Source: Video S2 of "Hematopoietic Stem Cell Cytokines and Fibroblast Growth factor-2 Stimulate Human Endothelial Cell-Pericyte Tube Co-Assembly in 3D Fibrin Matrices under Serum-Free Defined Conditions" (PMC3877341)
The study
The authors culture human umbilical vein endothelial cells with human brain vascular pericytes in three-dimensional fibrin gels, in serum-free medium of defined composition, and test which added growth factors and cytokines affect how the two cell types behave.

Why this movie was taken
It is one of several time-lapse recordings of the basic mixed culture. Endothelial cells carry membrane-targeted AcGFP (green) and pericytes carry mCherry (red). Endothelial cells were pre-treated overnight with VEGF and FGF-2, then the two types were mixed at random in the gel at about 4 endothelial cells to 1 pericyte, with SCF, IL-3, SDF-1α, Flt-3 ligand and FGF-2 added. Single panel, inverted fluorescence microscope. It covers 24 to 72 h of culture; the paper gives one image every 10 min for cultures of this kind, and the movie plays at 10 frames/s. No clock or scale bar is visible in the two frames seen, and no scale is stated for the movie.

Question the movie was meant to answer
How are the endothelial cells and the pericytes arranged in the gel, how does each type move or change shape, and how do their positions relate to each other over this period?

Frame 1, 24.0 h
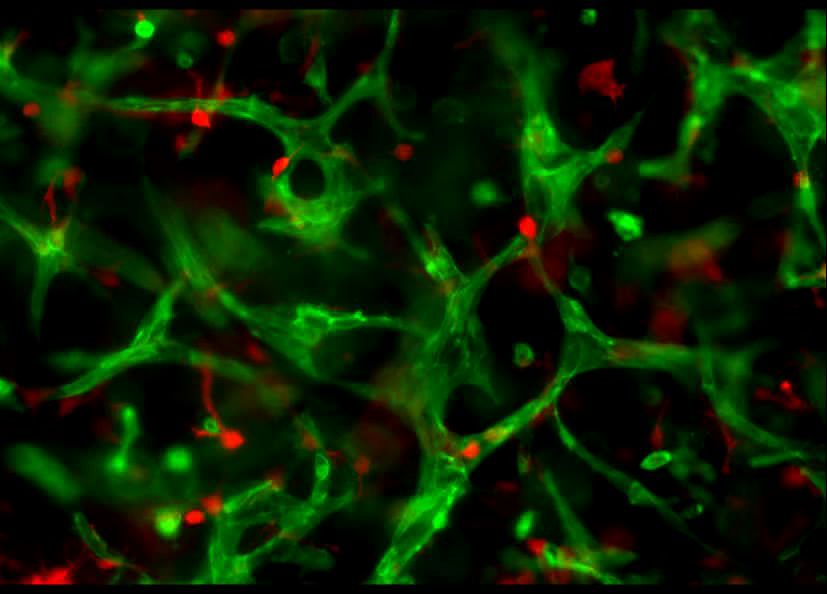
Two human cell types that were mixed at random in fibrin a day ago are sorting themselves into a capillary-like tissue. The endothelial cells, outlined by membrane-targeted AcGFP, have already joined into multicellular, branching cords that meet at broad junctions. In one place the network loops around a cell-free patch of gel. Some strands are wide with brighter edges, which would fit early lumens, but a widefield view of a thick gel cannot separate a hollow tube from a flat sheet. A minority of endothelial cells remain single and rounded, either not yet incorporated or dying.

The mCherry pericytes are mostly separate cells. Many are compact, and several sit against cords or at branch points. Others lie in the gel between them, including one with a long process reaching toward a nearby strand, probably probing or migrating.

In other work, endothelial cells open paths through matrix by adhesion and proteolysis, and release PDGF-BB and HB-EGF that recruit pericytes; the pericytes then help to deposit basement membrane and limit tube width. The added SCF, IL-3, SDF-1α, Flt-3 ligand and FGF-2 support this assembly without serum. The recording tests whether pericytes go on to associate with the tubes and move along them. Contact in this single projected view could be mere overlap in depth.

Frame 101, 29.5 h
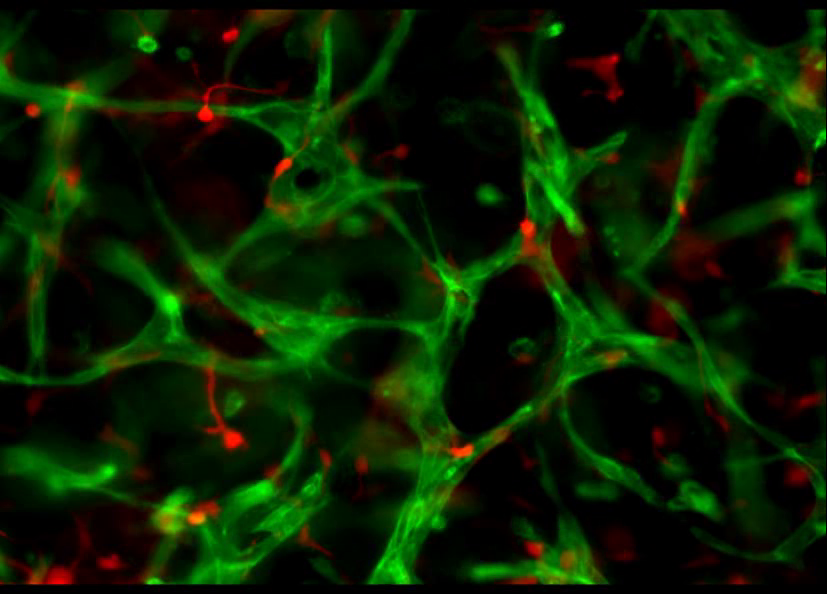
The endothelial cells are turning separate branches into a connected network, joining tip to tip and tip to side. The ring of cells sends a new strand to the cord below it, and another branch reaches the central junction. On the left, a cord lengthens, and a neighbouring branch appears to meet it. Probably these tips pull on fibrin and clear a path by proteolysis. A rounded endothelial cell drifts to a nearby cord and seems to join it, so at least some of these singles are viable.

Existing strands also remodel. The broad central sheet narrows as a small gap beside it opens into the larger one, while the ring's own hole shrinks, consistent with cells pulling together and spreading.

Most pericyte bodies move little but change shape. One sends a long process alongside its cord, and others lengthen on strands. The pericyte in the gel keeps its process on a cord without following it, which favours anchoring over active migration for now. Overlap in depth could still mimic some joins.

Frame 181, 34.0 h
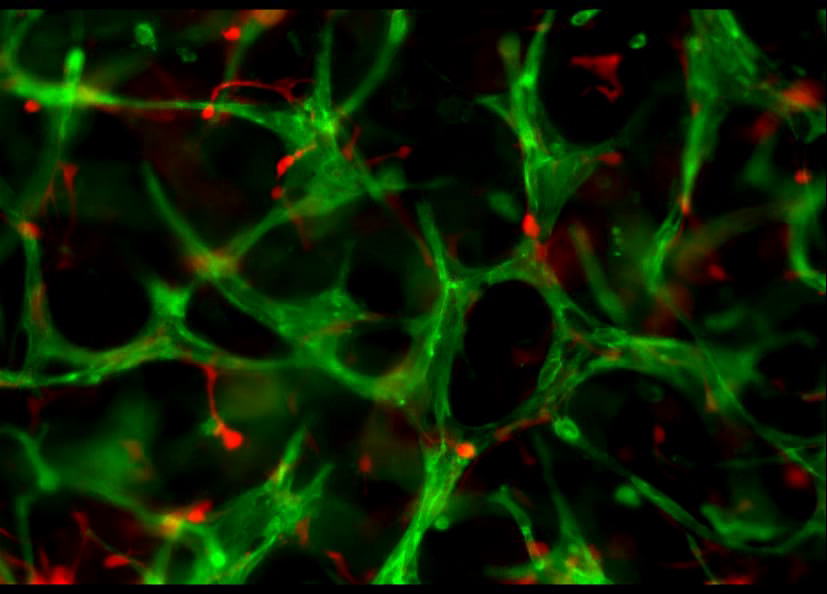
The endothelial cells are now pruning and reshaping as well as joining. On the left, one branch withdraws its free tip and appears to meet the neighbouring cord, enclosing a new gel-filled space. On the right, a cord thins to a thread below its bend while its endothelial membrane gathers next to a pericyte. The thin endothelial link from the ring to the central junction is lost, so some of the joins in my last note were temporary.

The ring's hole shrinks steadily and is gone by about 33 h, while the large central gap becomes a smooth oval. Cells spreading over the small hole and actomyosin tension straightening the cords probably explain this. A blunt projection on the upper central cord pulls back within an hour, and its cells then flatten into a sheet.

Pericyte bodies mostly hold position while the endothelium moves around them. The pericyte beside the ring's cord extends its long process to the junction, where the end branches. Such contacts could guide later spreading, though overlap in depth remains possible.

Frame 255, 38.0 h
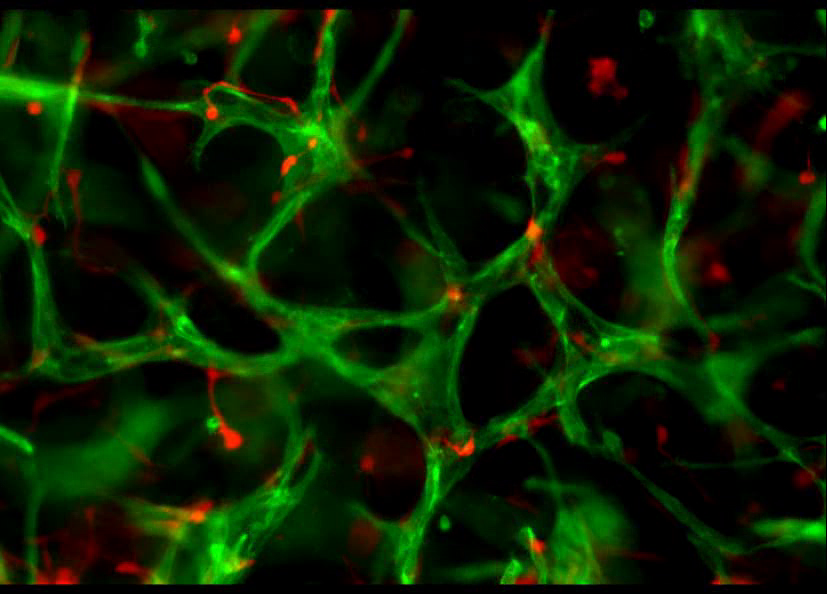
The endothelial cells are consolidating the network, adding joins while condensing broad sheets into narrower cords. Left of the large gap, a cell sheet sharpens into a pointed tip and by about 36 h appears to meet the cord opposite, enclosing a smaller space. Below the gap, a blunt-ended strand seems to join the rim at about the same time, and the link persists. The upper central sheet draws into a curved cord, and the gap's rim becomes straighter and more angular, as expected if actomyosin tension pulls cells between fixed junctions. The right-hand cord that I saw thinning has since extended its thread into a thicker strand, so that was not lasting pruning.

Pericytes concentrate at branch points. One gathers into a compact body at the gap's upper corner, though earlier it may have been out of focus, while another at the lower corner bends into a crescent, perhaps wrapping the cord. An isolated pericyte in the gel, away from visible cords, rounds into lobes after 37 h, suggesting blebbing or death; division is possible.

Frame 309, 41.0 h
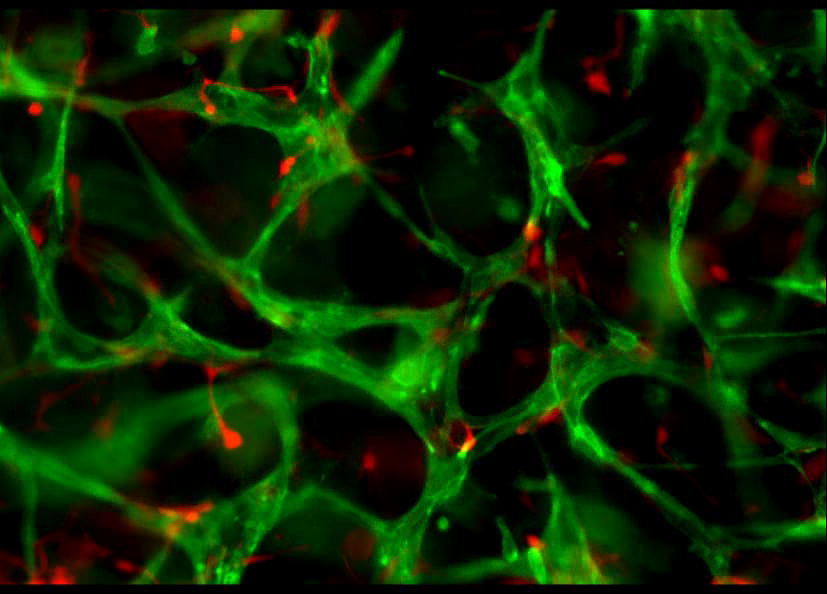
The endothelial cells keep the main circuit while filling in weak links. A strand grows back between the upper-left junction and the central one, along a line where a faint pericyte process lay at 38 h, so the pericyte or matrix already remodelled there may have guided it. Right of the large gap, endothelial cells bulge along a thin strand, then spread into a thick continuous cord. New arched joins form at lower left. A fresh blunt sprout also extends beside the upper central cord, while a branch from the upper-left junction withdraws. The gap's upper right wall thins to fine, beaded lines, from either stretching or an expanding lumen.

The crescent pericyte at the gap's lower corner closes into a ring by 41 h, which strengthens the case for wrapping, though depth is unresolved. The one at the left corner becomes diffuse, from spreading or defocus. The lobed pericyte in the gel compacts and sends out a long process, so death now looks unlikely.

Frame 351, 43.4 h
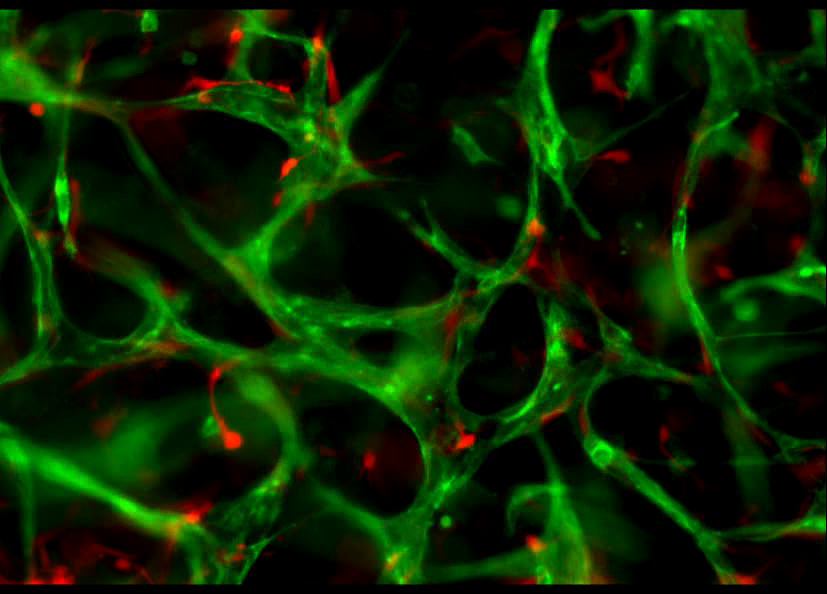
The endothelial cells are again testing and dropping weak links while the main cords hold. The strand between the upper-left and central junctions thins after 41.4 h and parts at about 42.2 h. Its central stump stays extended and forks by 43 h, so the filling-in I described was temporary. Tension probably exceeded adhesion, and the surviving tip is now probing the gel.

The upper central cord withdraws a fine side process and narrows into a straighter strand, while its blunt sprout becomes a thinner, longer one. A nearby compact single endothelial cell puts out processes from 41.8 h and elongates, so it is alive and motile. On the right, the cord below the second gap pinches near its junction, leaving a rounded, membrane-edged profile that could be a lumen or a rounded cell; a pericyte process spans the neck.

The pericyte ring opens into a crescent by 42.2 h, then compacts, so it was not stable wrapping. Most other pericyte bodies stay put.

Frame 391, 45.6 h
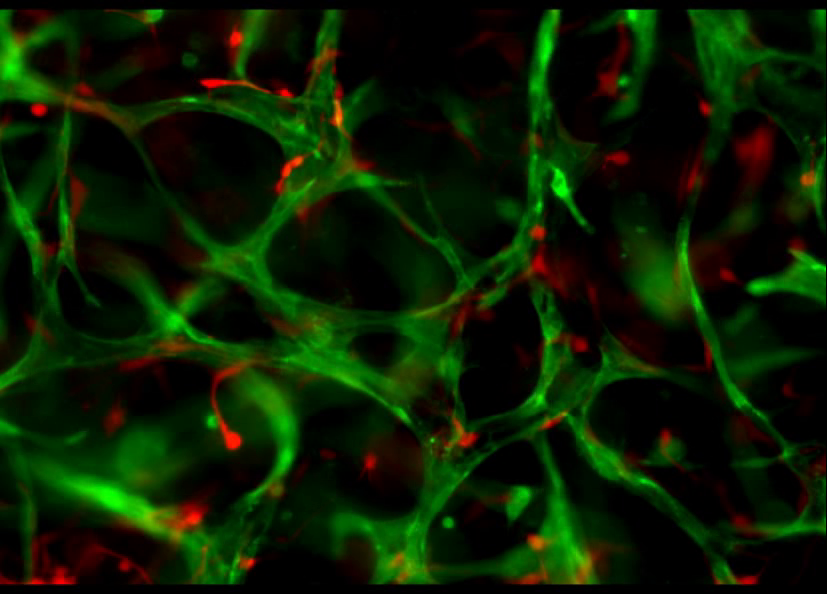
The endothelial cells restore one lost link, build another and give up two, so the network is still exchanging connections. The forked central stump and a new sprout from the upper-left junction appear to meet by about 45.2 h, rebuilding the strand that parted at 42.2 h. On the left, a pericyte lies between two cords from 43.7 h; endothelial membrane then follows the same line and spans it by about 45 h. The pericyte may provide a foothold or remodelled matrix, though both could simply use the same path.

Elsewhere, the thick lower-left cord pulls its outer end in after 43.7 h, probably by contraction after losing adhesion, though some blurring suggests it also shifts in depth. The strand joining the curved cord to the lower junction withdraws. The long right-hand cord begins to empty where it leaves the upper-right sheet: from about 44 h its bright endothelial end slides down the cord, and by 45.6 h only a thin strand with pericytes beside it bridges that stretch, as if cells are moving out of it. The sprout on the upper central cord slims into one compact cell with a single long process.

The rounded profile on the right-hand cord disappears after 44.8 h, so it was not a lasting lumen. The pericyte anchored by its long process keeps its body in place.

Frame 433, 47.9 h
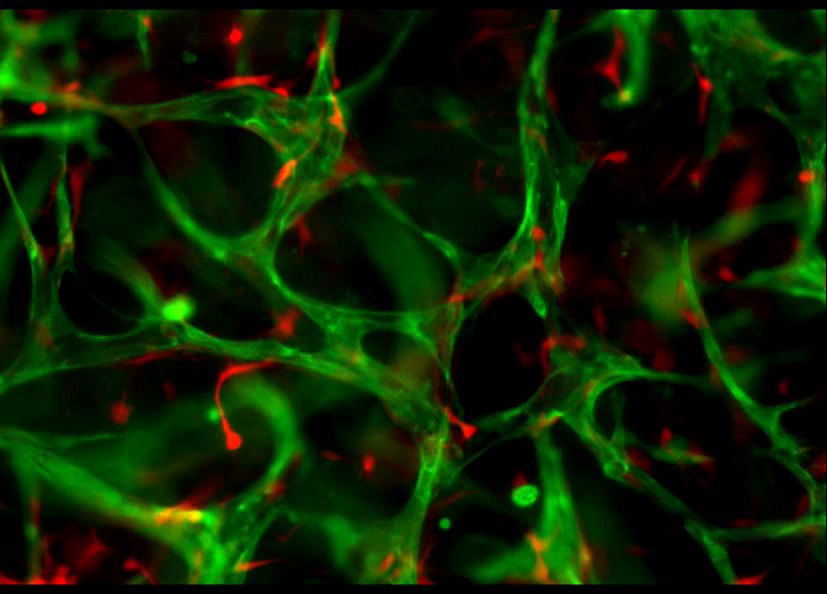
The endothelial network is now losing strands that looked like main supports. The right-hand cord, already thinned over about two hours, parts just below the upper-right sheet at about 46.2 h. It leaves a tapered free end and a row of beads along the old line by 47 h, with no clear recoil, so the cells probably left the stretch before its last thread failed. The right wall of the central gap also thins and separates by 47.9 h, with a pericyte lying near the break.

Elsewhere endothelial cells reinforce the circuit only briefly. The rebuilt strand from the upper-left junction is continuous and thicker by about 46.8 h, then thins again by 47.9 h. The cell that formed the sprout beside the upper central cord stops pointing away, aligns with the cord after 46.2 h and lies along it by 47.6 h, so a sprout can be taken back into its parent cord. On the left, a short crossing branch draws in and rounds into a bright body by 46.7 h, and a single cell below the gap also rounds up; neither divides visibly, so detachment or death is possible.

Pericytes elongate along the gap's upper margin, and one becomes exposed as the central sheet condenses. The tethered pericyte lengthens its process along the endothelial cord while its round body starts to shrink.

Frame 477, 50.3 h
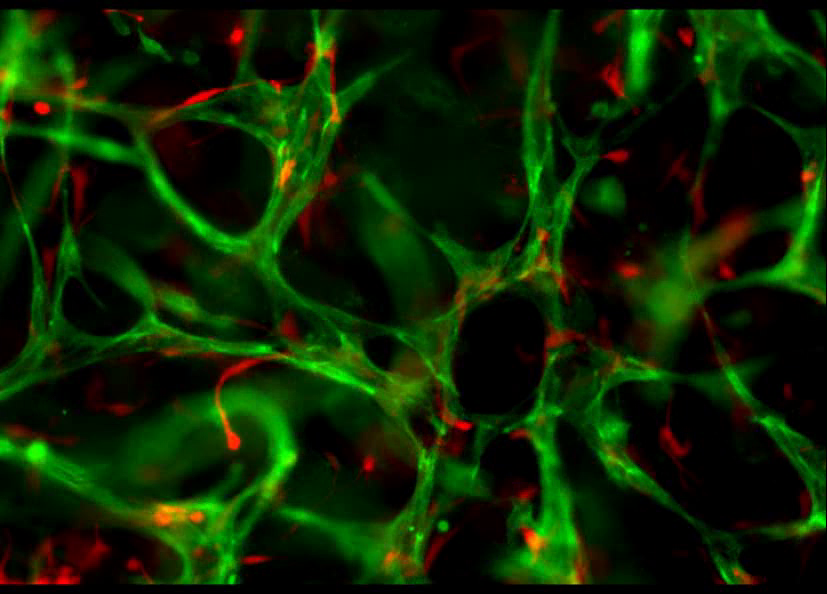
The endothelial cells are drawing sheets into thinner struts, so some joins fail while others are rebuilt. At the junction below the central sheet, the descending cord's upper end bunches up by 48.3 h. The junction then opens into holes and is reduced to threads by 50.3 h, with pericytes alongside, as expected if contraction is outpacing adhesion. The diagonal strand rebuilt at 45.2 h thins and pulls free of the upper-left junction at about 49.5 to 49.9 h, so that repair lasted only a few hours; its other end stays on the central junction. The broken right-hand cord thins back from its free end, leaving a pericyte along its former path.

In contrast, the central gap's right wall bridges again from about 48.7 h and becomes continuous with the cord below. A new branch beside the upper right-centre cord sends fine processes into the gel.

Detachment or death now looks unlikely for the two rounded endothelial cells: the left one elongates after 49.5 h, and the one below the gap settles against a cord. The tethered pericyte keeps its position, but its body goes on shrinking as its process lengthens along the cord, so the cell is spreading toward the endothelium. Another stretches along the upper-left sheet's margin. A lower-left pericyte signal resolves into two round bodies; two neighbours already lay there at 24 h, so separation is more likely than division.

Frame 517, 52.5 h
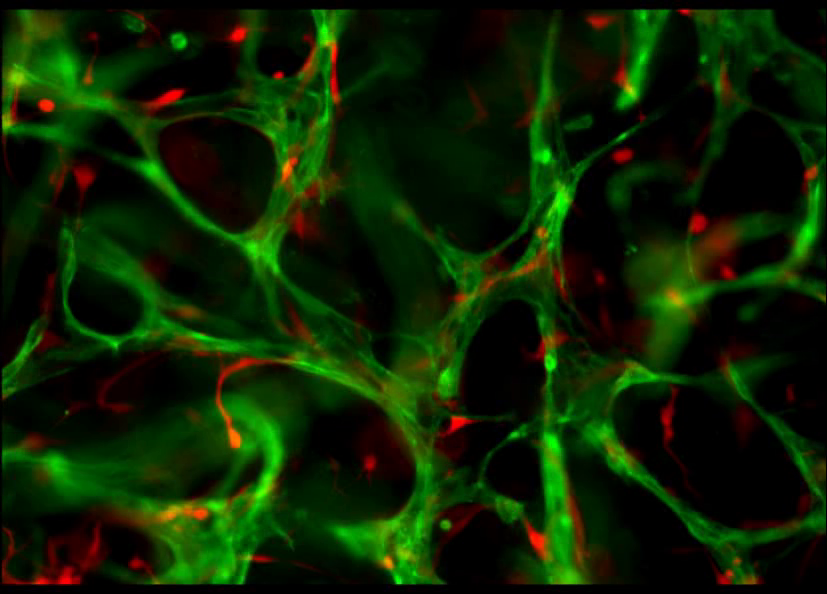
The endothelial cells repair the junction below the central sheet instead of losing it, so the failure I suggested at 50.3 h was temporary. Threads persist until about 51 h. Membrane then fills in, and by 52.5 h the left cord curves continuously into the descending one, probably because cells spread along the remaining bridges.

Tension still decides which other links survive. The thin floor of the central gap parts by 50.7 h. A flat cell below it then bridges toward the right-hand cord, but its link stretches into a fine, beaded arc. The detached diagonal strand recoils with a rounded tip, and the far-left strand shortens to a stump while its neighbour becomes a smooth arch. Meanwhile, the upper right-centre branch lengthens its process into the gel, and the lower-right cords join more firmly.

The pericyte at the gap's lower corner turns angular and, from about 52 h, lies at the base of a fine process crossing the gap. That process may be its own or endothelial. The tethered pericyte remains anchored.

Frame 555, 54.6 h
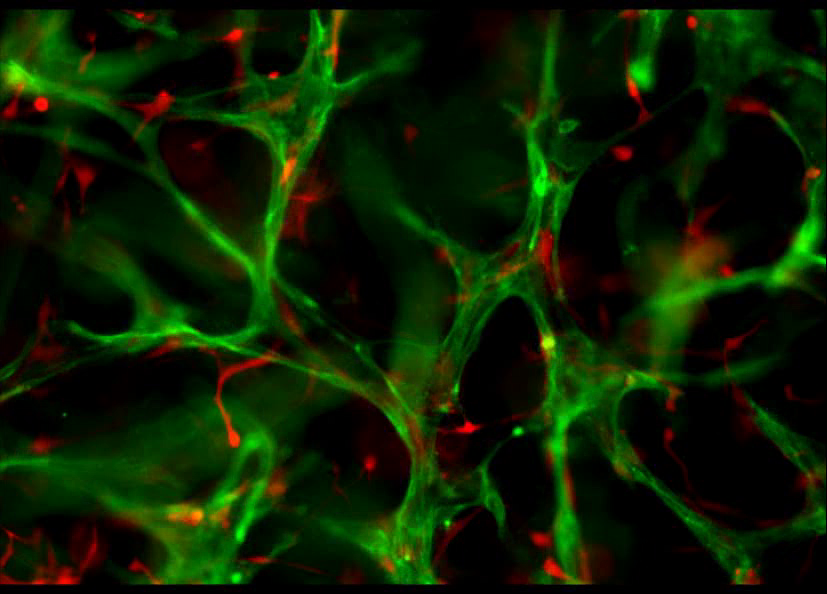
The endothelial cells keep converting sheets into tensed cords, and links without firm anchorage give way. The left-hand arch frees its upper end by about 53.3 h and draws back onto the cord below. Nearby, the upper-left strands straighten into a sharp V, and the link beneath them thickens into a continuous curve with that cord, probably as cells move along existing membrane. The beaded arc below the central gap parts from the right-hand cord by about 54.3 h, leaving a rounded tip while its cell elongates. In contrast, spreading membrane fills the space between that cord and its right-hand neighbour.

The process crossing the gap now carries mCherry from the corner pericyte, so it is at least partly the pericyte's own. In the upper right-centre, the endothelial branch thins and its bulk retracts, while a pericyte at the detached strand's rounded tip extends toward it from about 53.6 h. The pericyte may be bridging the break, although depth is unresolved. The tethered pericyte remains in place.

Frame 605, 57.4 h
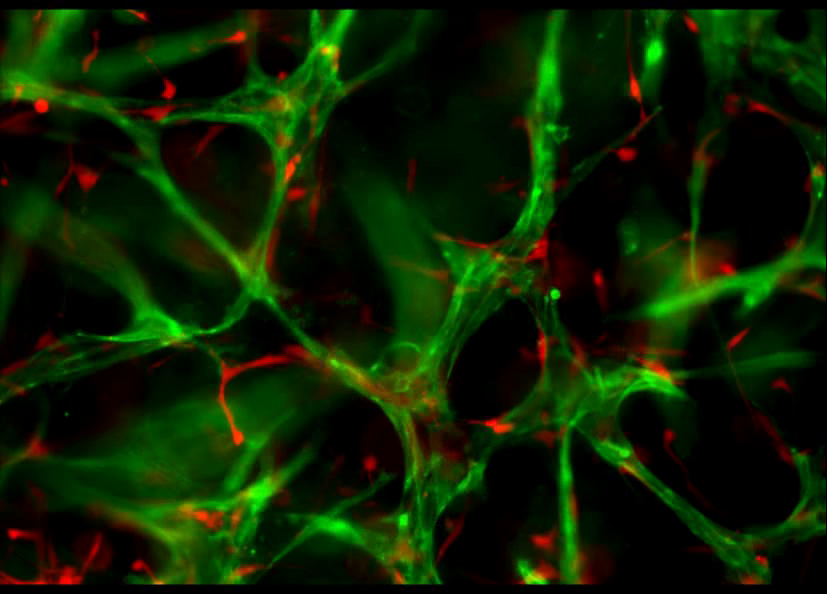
The endothelial cells replace two parallel strands with one cord and shed weakly held side links, probably under tension. Between the left side and the junction below the central sheet, the thin upper strand parts by about 55.1 h, and the lower strand lets go of the left-hand curve by about 55.6 h. A pericyte already lies on the line from the V-shaped junction to the lower strand, and endothelial membrane fills along it, so by 56 h a single cord runs from that junction. The pericyte may have held or marked the route, though depth is unresolved. The cell of the broken arc recoils into a compact body by 56 h, then elongates again and spreads against the neighbouring cord, so losing its anchor did not kill it.

Pericytes occupy several places where endothelium withdraws. The gap-crossing pericyte shifts its body toward the right wall, and endothelial membrane meets it there from about 56 h, restoring a floor. That wall thins above, with another pericyte alongside. The tethered pericyte extends its long process onto the new cord, while its body is now about two-thirds of its first width.

At the merged junction, endothelial membrane outlines a rounded profile, possibly a lumen, a vacuole or a folded edge. On the upper right, a thin strand with a pericyte now reaches the cord below.

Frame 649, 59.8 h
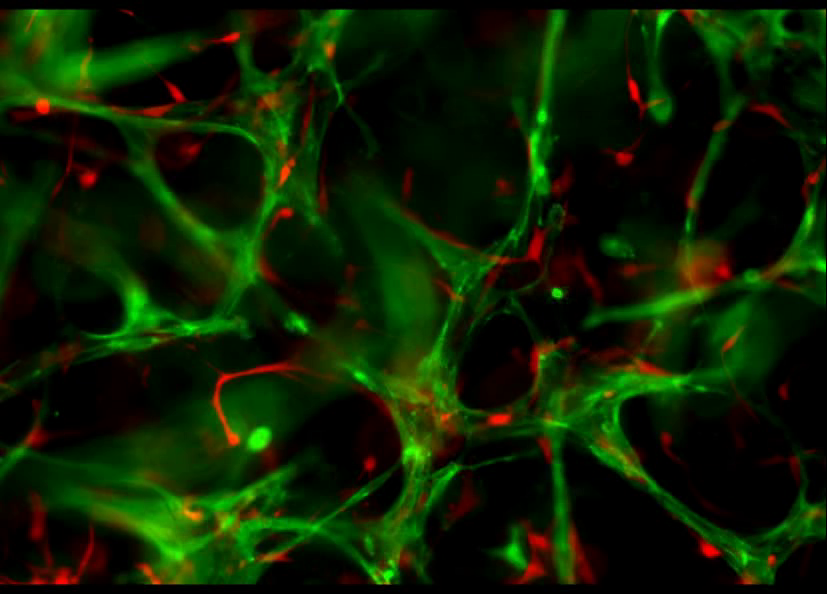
The endothelial cells lose the single cord formed at 56 h, so that consolidation did not last. Between the left junction and the junction below the central sheet, the cord thins from about 58.6 h while its membrane gathers into a bright spot. It parts between 59.4 and 59.8 h, leaving two blunt stumps, the lower drawing back toward the central junction. The slow thinning and quick break suggest tension overcoming adhesion. The upper central cord also begins to fail at its base: from about 58 h its membrane bunches upward, leaving fine strands to the junction beside a pericyte.

The tethered pericyte was apparently under load too. When the thin endothelial thread at its corner disappears by 59.8 h, the sharp fork starts to relax into an arc while its process ends stay anchored, suggesting mechanical coupling. Near its lower end, an elongated endothelial cell shortens from 59.0 h and rounds up by 59.8 h; entry into mitosis, detachment or death could explain this.

The rounded profile at the central junction flattens and vanishes, arguing against a stable lumen. Elsewhere, endothelium strengthens the central gap's floor around a compact pericyte, and the thin upper-right strand thickens alongside pericytes.

